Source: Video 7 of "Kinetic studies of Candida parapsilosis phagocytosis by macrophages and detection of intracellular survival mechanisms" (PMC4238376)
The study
The authors use live cell video microscopy to follow how mouse J774.1 macrophages and human blood-derived macrophages interact with three yeast species, Candida parapsilosis, C. albicans and C. glabrata, and compare the separate stages of phagocytosis.

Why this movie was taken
It is one of a set following individual macrophages and C. parapsilosis over time. Live C. parapsilosis CLIB 214 cells expressing GFP from a constitutive promoter (green) were added to J774.1 macrophages (one figure legend says J774.2) at 3 fungal cells per macrophage. The macrophages are unlabelled in the grey transmitted-light image. The general protocol also used LysoTracker Red for acidic compartments, but no red is evident in the first and last frames. Single panel, spinning disk confocal, 40x oil objective, 37°C, 5% CO2. Assays were imaged over 6 h; the frame interval and the exact span of this clip are not stated, and no clock is printed. Scale bar 10 µm.

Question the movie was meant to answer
What happens to the macrophage and to the fungal cells during their time together?

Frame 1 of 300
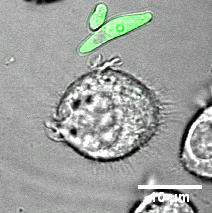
A J774 macrophage is sharing the dish with live *Candida parapsilosis* and has not yet made visible contact with it. In macrophages generally, dectin-1 binds β-glucan in the yeast wall while other receptors, such as the mannose receptor, bind its mannan; for *C. albicans*, dectin-1 is the main non-opsonic uptake receptor (PMC2583056). Actin then drives a membrane cup around the particle, which closes into a phagosome that acidifies by fusing with lysosomes. The experiment asks how this sequence unfolds against a fungus that can keep growing and budding, and what it costs each partner.

The macrophage, about 16 µm across, looks alive and active. Membrane folds, probably actin-driven ruffles, rise from the edge facing the yeast and from a second site on its flank, while fine filopodia or retraction fibres fringe the rest. Vesicles and dark granules pack its cytoplasm. One frame cannot show whether the ruffle near the fungus is a directed response or routine sampling of the surroundings.

Both fungal cells express GFP throughout their cytoplasm, consistent with intact cells. One is a small oval yeast, about 4 µm long; the other is a spindle nearly 13 µm long, probably a pseudohyphal-type cell, with a dimmer patch that may be a vacuole. Its length could make engulfment harder. No clearly GFP-bright yeast lies inside the macrophage; the faint signal near its upper edge is too weak to interpret.

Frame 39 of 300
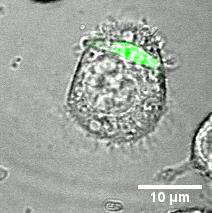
The macrophage has polarised toward the fungus, caught it and drawn most or all of the spindle cell into its front. Ruffling on the fungus-facing side grew while the flank ruffle disappeared. The body then stretched into a pear shape until its ruffles met the fungus, which favours a directed response over routine sampling, though cues and chance are not separable here. Rac-driven actin assembly probably pushed the front out, with myosin contraction helping bring up the rear, which advanced about 3 µm.

After contact, membrane folds gathered around the spindle, and the narrow front widened as the fungus came to lie sideways between the ruffles and the nucleus. At about 12 µm it spans the cell and squares off its front. Whether the phagosome has sealed is unclear in one optical plane.

The spindle keeps its GFP, so its cytoplasm is probably intact; its dimmer end may be vacuolar or out of focus. The small yeast probably escaped: it overlaps the spindle at frames 20-21, lies apart from it on the side away from the macrophage at frame 22, and is out of view from frame 23. No second fungal body is visible beside the captured spindle, so only the spindle's uptake is supported.

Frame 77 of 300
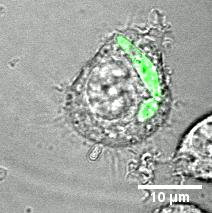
The macrophage now holds the spindle well inside, and the swallowed fungus is growing: it puts out a bud inside the host. A GFP-positive knob appears at the spindle's inner tip at frames 45-46, about 2 µm long, and widens and lengthens to about 3 µm by frame 56 and 4-4.5 µm by frames 70-77. It stays joined through a narrow neck, and its projected area rises about fourfold. A returning free yeast would come back into focus at full size; this steady enlargement at a fixed neck fits budding much better. The macrophage's internal environment has therefore not stopped fungal growth.

Meanwhile the macrophage swings the spindle about 35-40° to lie lengthwise beside the nucleus, mostly by frame 64. Cytoplasm with granules surrounds most of it, which supports full uptake, though one plane cannot prove the phagosome has sealed. Microtubule motors and cortical actin probably turn such a stiff load; the large nucleus may also steer it. The spindle body itself stays about 12 µm long, and its formerly dim end now shows GFP, so focus probably explains that dimness better than a vacuole.

A GFP-negative oval particle, possibly an unlabelled or dead yeast, has reached the macrophage's rear, and ruffling has resumed at its front.

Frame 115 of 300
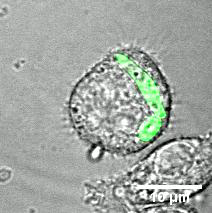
The macrophage has stopped migrating and rounded up, probably to enter mitosis. Its ruffled front persists to about frame 100, then collapses by frame 115, leaving a near-circular cell about 16 µm across, ringed by fine fibres that probably keep it anchored. The nuclear outline is last seen around frame 98 and is lost by 100-102, as expected if the envelope is breaking down. A neighbouring macrophage keeps a crisp nucleus, so focus alone is a weaker explanation, but no metaphase plate is visible. Early injury could also round the cell, though it shows no blebbing or obvious swelling.

In mitotic cells generally, Cdk1 remodels adhesions while RhoA-driven cortical tension rounds the cell.

The fungus stays inside, pressed near the cortex and bright with GFP. Its bud finishes most of its enlargement early in this interval, reaching about 5 µm by frames 86-94 and then holding that size, while the spindle stays about 12 µm. Mother and bud move together and keep their narrow junction. The GFP-negative particle remains attached outside, while the neighbour crawls close, ruffles leading.

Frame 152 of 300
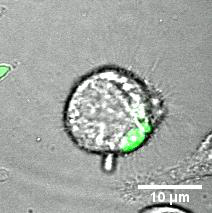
The macrophage is probably still in early mitosis with the fungi on board, and it has not divided. By frame 121, rod-like striations fan out where the nucleus had been, and by frames 140-146 they surround a smoother centre. Condensed chromosomes arranged around a spindle seen end-on would look like this, which strengthens the mitotic reading over injury, although without a DNA label it stays an inference.

Rounding tightens late: by frame 152 the main body is about 14 µm across with a thicker dark rim, leaving a small lobe beside the fungus and fine retraction fibres. Cortical tension has probably lifted the cell, though a focus shift may contribute.

The long fungus loses GFP progressively from its far end after frame 121, while its outline persists and its partner stays bright. Tilting out of the confocal plane explains this better than killing, since leaking cytoplasm should dim the whole cell.

The neighbouring macrophage retreats, trailing a thin process, and another GFP-positive fungus enters nearby.

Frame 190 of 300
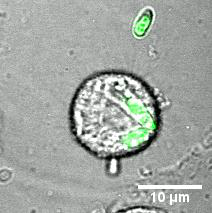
The macrophage is still rounded and undivided, probably held in prometaphase or metaphase. The striations keep shifting but still fan around a smoother centre, clearest in frames 177-184, with no furrow or separating chromosome masses. If the clip spans the full six hours, it has been round for about 90 minutes, which is long for these phases. The stiff fungal pair might hinder chromosome alignment, but that is a guess. The side lobe has mostly been drawn into a rounder body by frame 190, suggesting continued cortical tension and an intact cell.

The long fungus regains GFP by frame 158, fades around 177 and brightens again. Lost cytoplasm would not return this way, so the recovery strengthens the tilting explanation. Its bud holds at about 5 µm. The two stay hinged at the cortex, but the visible angle between them closes from about 90° to 70°, as if the tightening host were folding the fungus at its neck; tilting could exaggerate this.

Free GFP-positive *Candida* pass by, turning as they go. These yeasts are non-motile, so fluid flow probably carries them, and the macrophage makes no visible reach for them.

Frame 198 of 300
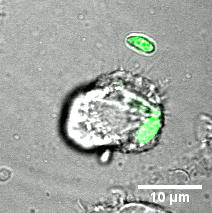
The macrophage has broken its long rounded state and is probably entering anaphase, with cytokinesis just beginning. From frame 194 the rim thickens on the side away from the fungi. By frame 197 that side bulges outward, and by frame 198 the cell is about 16 µm long, up from 14 µm, with shallow notches on opposite flanks. In dividing cells generally, spindle elongation and polar relaxation lengthen the cell while RhoA directs an actomyosin ring to pinch the middle. The notches would fit an early furrow, but I see no separated chromosome masses, so lopsided respreading after a failed mitosis remains possible.

The two halves differ: the fungus-free one stays tall and smooth, while the fungal one flattens, with folds and fine protrusions. A tilted division axis could explain this.

Both fungi remain in the flattening half, so a division here could leave one daughter with the whole load. The long one dims again while its partner stays bright, probably another tilt. A free yeast tumbles close by at frame 195 without being caught.

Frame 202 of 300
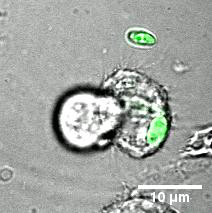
The macrophage is now dividing: a cleavage furrow cuts in between its two halves, which weakens the alternative of lopsided respreading after a failed mitosis. The shallow notches deepen through frames 199-201, first and most clearly on the flank carrying the GFP-negative particle. By frame 202 the waist is about 5 µm across and the cell about 18-19 µm long. In animal cells generally, the spindle midzone activates RhoA, and an actomyosin ring then closes over several minutes. Fine lines along the division axis at frames 198-199 could be spindle or midzone, but without a DNA label I cannot confirm chromosome separation. The halves remain joined.

The fungus-free half rounds into a tall ball, while the other stays flatter and fringed with fine protrusions. Both visible fungal bodies remain in that half, so inheritance is becoming one-sided. The bright one keeps its GFP; the long one stays dim, its visible inner end near the furrow, without visibly blocking it. The GFP-negative particle is wedged outside in the cleft.

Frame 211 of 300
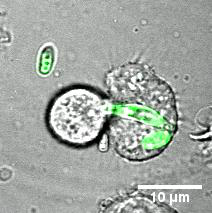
The macrophage is completing most of its cytokinesis: by frame 207 the furrow has closed from about 5 µm to a neck near 2 µm, then it narrows little more. The contractile ring has probably done most of its work, leaving an intercellular bridge, but the halves are still joined. Closure is uneven: a small bulb of cytoplasm sits between the halves at frames 203-205, then shrinks into the neck.

The fungus-free half stays a tight ball about 10 µm across, while the fungal half flattens and bends around the neck. Neither shows a distinct re-formed nucleus.

The long fungus regains GFP from frame 207, again favouring tilt or focus over leakage. It now runs from the far cortex to the neck, its tip at or just inside the bridge by frame 211. Such a stiff rod could obstruct the last narrowing or abscission, so it may no longer be a harmless passenger. Its partner also keeps GFP, leaving both fungi mainly with one daughter.

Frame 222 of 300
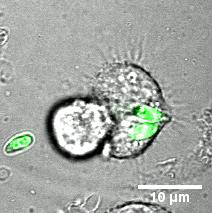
The two halves of the dividing macrophage are drawing back together, and it is unclear whether cytokinesis will finish. The narrow neck stays visible to about frame 220. By frame 222 the tall half presses broadly against the fungal one and hides it, so this could be respreading daughters overlapping around an intact bridge, or a furrow starting to regress. The tall half loses its smooth round outline around frames 217-220, becoming angular, probably as mitotic cortical tension relaxes.

The fungal half is stretched into a point where the two fungi join. The long one spans from neck to far cortex until about frame 220, so it probably acts as a strut, though adhesion could also hold that corner. By frame 222 its inner half has lost GFP while the outer half stays bright, most likely another tilt as the hinged pair shifts. More fine fibres fringe this half, suggesting adhesion or respreading.

A free GFP-positive yeast touches or overlaps the tall half at frames 213 and 218 but leaves uncaptured; contact alone does not trigger uptake here.

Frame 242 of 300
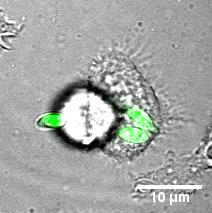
The two halves are being drawn together instead of parting, so failure of cytokinesis remains a real possibility. The tall half becomes lobed around frames 225-229, with the extra lobe on the side where the neck was; this could be cortical blebbing or cytoplasm refilling the neck. It then moves partly over its sister and rounds again, and the pair ends roughly 2 µm shorter end to end than at frame 222. A fine line divides the tall mass from about frame 232. At frame 235 it continues the fungal half's edge, so it is probably that half's margin or a membrane boundary between the two. A new metaphase plate is unlikely so soon after division. Daughters overlapping around an intact bridge and a furrow beginning to regress would look alike here.

The fungal half loses its dark rim and extends more fine fibres, consistent with flattening and renewed adhesion. Mother fungus and bud remain hinged at its pointed corner and keep GFP, so killing is not evident, and neither has clearly enlarged further. The long one now shows only about 6 µm, probably because it is tilted or its inner part is hidden.

A free GFP-positive yeast lingers beside the tall half. By frame 242 its near end is obscured at that cell's rim, which could be binding, early uptake or simple overlap.

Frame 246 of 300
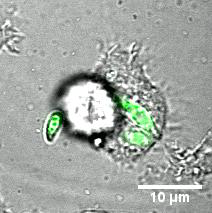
The fungal daughter is becoming motile-looking again while its tall sister stays rounded. Across four frames, its far margin exchanges a smooth edge with fine fibres for thicker, ruffle-like folds, probably because Rac-driven actin assembly is returning after division. A round vesicle in the cytoplasm behind that margin looks ring-like by frames 245-246. It could be a macropinosome, but it may only have come into focus.

The free yeast was not engulfed: it separates from the tall daughter at frame 243, turns in the open medium, and lies beside that cell again by frame 246. The earlier apparent engagement was therefore overlap or weak binding. A still-rounded daughter may be poorly equipped to form a phagocytic cup, though this is a guess.

Both internal fungi stay hinged at the same corner with GFP retained. The long one's visible length recovers from about 6 to 8 µm, within its earlier 12 µm, so tilting explains this better than growth. The bridge remains hidden, leaving abscission unresolved.

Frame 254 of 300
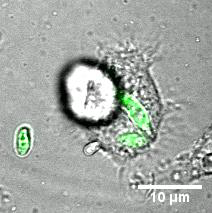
The fungal daughter sends up a ruffle, then withdraws it, while its tall sister has yet to flatten. Thick folds on the fungal daughter's far margin persist through about frame 250, then break up into finer protrusions by frames 253-254, so this was probably a brief burst of branched actin assembly rather than a lasting leading edge.

The tall daughter stays about 10 µm across but shifts roughly 2 µm, probably pulled or rolled by its sister. At frames 249-250 its dividing line spans the whole cell and ends at the GFP-negative particle, on the fungal daughter's edge. That strengthens the reading of a margin lying beneath, rather than a metaphase plate. The bridge remains hidden.

The shift uncovers the particle, about 3 µm long, still outside and at the cell edge: lasting contact has not led to uptake. The GFP-positive free yeast drifts about 5 µm off.

Both internal fungi keep their GFP and hinge; the long one shows about 9 µm, again without clear growth.

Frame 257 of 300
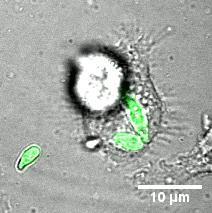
The fungal daughter is strengthening its hold on the substrate while its tall sister shifts further over it, still without flattening. Fine fibres along the fungal daughter's flank become more numerous and reach about 3 µm by frame 257. They could be new filopodia or retraction fibres left as the edge pulls in; the edge does not clearly advance, so this is not yet migration.

The tall daughter moves about 2 µm and loses the even dark rim at its outer corner from frame 256, perhaps because its cortex is locally relaxing or bulging. Its dividing line breaks into irregular mottling, while a fine edge emerges below it and runs toward the GFP-negative particle. This fits the sister's margin lying beneath, though less cleanly than before. Abscission remains hidden.

The long fungus swings roughly 10° with its host, and both internal fungi stay hinged and GFP-positive without clear growth. The GFP-negative particle turns or lifts out of focus but remains at the edge, and the free yeast tumbles away uncaptured.

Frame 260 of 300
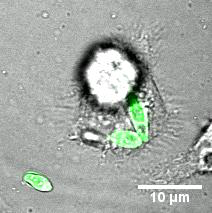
The tall daughter restores its rounded cortex and slides about 2 µm further over its sister, still without flattening. The gap in its dark rim closes by frames 259-260, so the suspected relaxation at that corner was brief, perhaps a bleb that retracted or a local tilt. Its dividing line does not return and only mottling remains. That gives no further support to the sister's margin lying beneath, though a thick cell could hide it. Abscission remains unresolved.

The fungal daughter now bears fine fibres on both flanks as well as its far margin, including the side the tall cell has uncovered. This fits firmer adhesion, but without a ruffling front it is not yet migrating. The long fungus turns several degrees more upright, its GFP fading where its inner tip meets the tall daughter's rim; both fungi stay hinged and GFP-positive.

The GFP-negative particle tips end over end yet stays at the edge, as if loosely tethered. A neighbouring macrophage's body moves closer behind its ruffled margin, and the free yeast drifts by uncaptured.

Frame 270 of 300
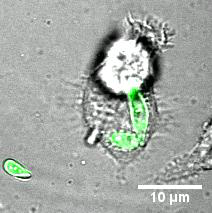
The daughters are regaining front-rear organisation, and the tall one may now be starting to respread. Ruffles rise at frames 262-263, subside by 265, then return larger by 268-270, which points to repeated bursts of Rac-driven actin assembly. Around frame 265 a thin margin runs from the fungal daughter past the tall cell to this ruffle, so the fungal daughter probably makes it, stretching beneath her sister. By frame 270 the tall daughter shifts about 2-3 µm toward it, turns angular and loses its dark rim there; it may be joining in or simply being pulled.

At the opposite end, the fungal daughter's edge smooths and tapers to a point past the fungi, like a forming rear, though thin spreading is possible.

At frames 262-265 the long fungus shows faint GFP within the tall daughter's outline, giving about 11-12 µm in all, its original length. It probably lies partly over or under that cell, or still reaches into the bridge, and has not clearly grown. Both fungi keep their GFP and hinge, and the GFP-negative particle stays outside, so abscission remains unresolved.

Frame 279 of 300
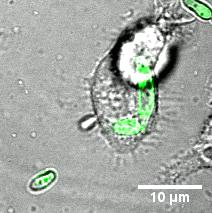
The fungal half is moving again as a polarised cell, carrying her still-rounded sister and the fungi. Her ruffled front persists and extends, while her tapered rear shortens and rounds, leaving fine fibres. The rear, internal bud and attached GFP-negative particle all advance about 2 µm. Actin assembly at the front and myosin contraction at the rear probably drive this.

The tall half tapers toward the front until about frame 275, then regains a dark rim, so she was probably pulled rather than starting to respread. By frame 279, a fine edge continues the fungal half's flank through the tall outline to the ruffles, strengthening the idea that she lies beneath and makes them.

GFP from the long fungus shows increasingly within the tall outline, so in projection it now reaches into the territory of both halves. One optical plane cannot tell whether it lies under the sister or passes through a remaining connection into her, so obstruction of the bridge stays possible and abscission unresolved. About 10-11 µm of it is visible.

A thin process nearly meets another free GFP-positive yeast at frame 279, perhaps contact, but no cup has formed.

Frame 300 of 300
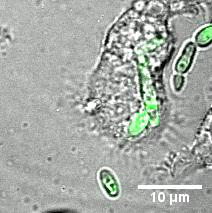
The division has probably failed: the tall half flattens and the two halves merge into one cell outline, with the fungus lying across both former territories. Her dark rim persists to about frame 291. By frames 295-297 it is gone on the side facing the fungal half but still marks her outer side, and by 300 it has vanished, leaving one broad granular sheet with no visible boundary or distinct nuclei. A regressed furrow, giving a binucleate cell, explains this best; closely overlapping daughters cannot be excluded without a membrane or DNA label. In J774 macrophages holding *C. albicans* hyphae, failed divisions likewise end in fusion, and the hypha spanned both daughters in every case (PMC3430961).

The fungus has also gained a second outgrowth. The long body shows about 12 µm by frame 285, and from frames 288-289 a further GFP-positive segment appears at its inner tip, opposite the first bud, measuring about 4 µm by frame 295. Together they run 15-16 µm, beyond the original 13. It is probably another bud that grew while the tall half hid it, since it comes into view within a few frames. The first bud keeps its 5 µm, and its angle to the long body has reopened to about 120°. All three parts retain GFP, so no killing is evident.

The GFP-negative particle now overlaps the spreading margin, with uptake unproven. A budded GFP-positive chain lies alongside, uncaptured.

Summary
Macrophages generally bind yeast wall sugars through surface receptors and engulf the yeast by actin-driven membrane extension. The resulting phagosome then acidifies. Here, a J774 macrophage ruffled toward a spindle-shaped *C. parapsilosis* about 13 µm long, drew it in by frame 39, and turned it beside the nucleus by frame 77. A small free yeast that had touched the spindle left at frames 22-23. Inside the host the spindle budded: a GFP-positive knob appeared at its tip at frames 45-46 and grew from about 2 µm to 5 µm by frames 86-94, staying attached at a narrow neck.

The macrophage lost its nuclear outline by frames 100-102, rounded by frame 115 and stayed round to about frame 194, probably in mitosis. It furrowed at frames 198-202 and narrowed to a neck about 2 µm wide by frame 207, with the long fungus reaching into that neck by 211. The halves then pressed together without separating. The half holding the fungi readhered and was moving by frame 279, while its sister stayed mostly round until about 291, then flattened into a common sheet by 300. A second outgrowth, about 4 µm long, came into view at the long fungus's other tip from frame 288. Fungal dimming came and went, which tilt explains better than killing. Without a clock, frame numbers are the only times.

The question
The movie answers it for this cell. The macrophage captures a long fungus (frames 1-39), very probably internalises it (64-77), rounds up (115-190), furrows with the fungus aboard (198-211), fails to separate, and probably becomes one cell again (222-300). The authors' legend describes this clip as aborted mitosis, with the attached daughters fusing back together. The fungus survives long enough to bud inside the host (46-94, and probably again by 288). There is no visible lysis and no escape, and GFP is retained, although GFP alone does not prove viability after growth stops.

Three points stay open: whether the phagosome sealed and acidified (no LysoTracker signal is evident in any frame), whether the final cell holds two nuclei, and how general this is. Another clip of the same study also shows a furrow that forms and then opens again.

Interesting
1. Cytokinesis stalled with a long fungus lying from the far cortex into the neck (210-220), and the fungus ended across both former halves (289-300). It may have blocked closure or abscission mechanically. With *C. albicans*, 35.9% of J774.1 divisions failed, against 0.9% without fungus, and hyphae spanned both daughters in every failure (PMC3430961). Confidence is fairly high that division failed, moderate that the fungus caused it. Compare H2B- and membrane-labelled macrophages holding spindles, short yeasts, rigid beads or nothing.

2. The swallowed fungus budded at one tip and probably later at the other (46-94, 288-300), so host uptake did not stop growth. Confidence is high for the first bud, which enlarged about fivefold in projected area, and moderate for the second, which grew out of sight. Label fungal walls before uptake and take z-stacks, with heat-killed yeast as a control.

3. The mother-bud hinge closed from about 110° (56-100) to about 40° (235) as the host rounded and furrowed, then reopened to about 120° (297) as it spread. Macrophages can fold *C. albicans* hyphae, often at septal junctions (PMC8053999), so host tension may bend this fungus at its neck. Confidence is low to moderate, because tilt changes projected angles. Measure the angle in 3D with and without myosin inhibition.

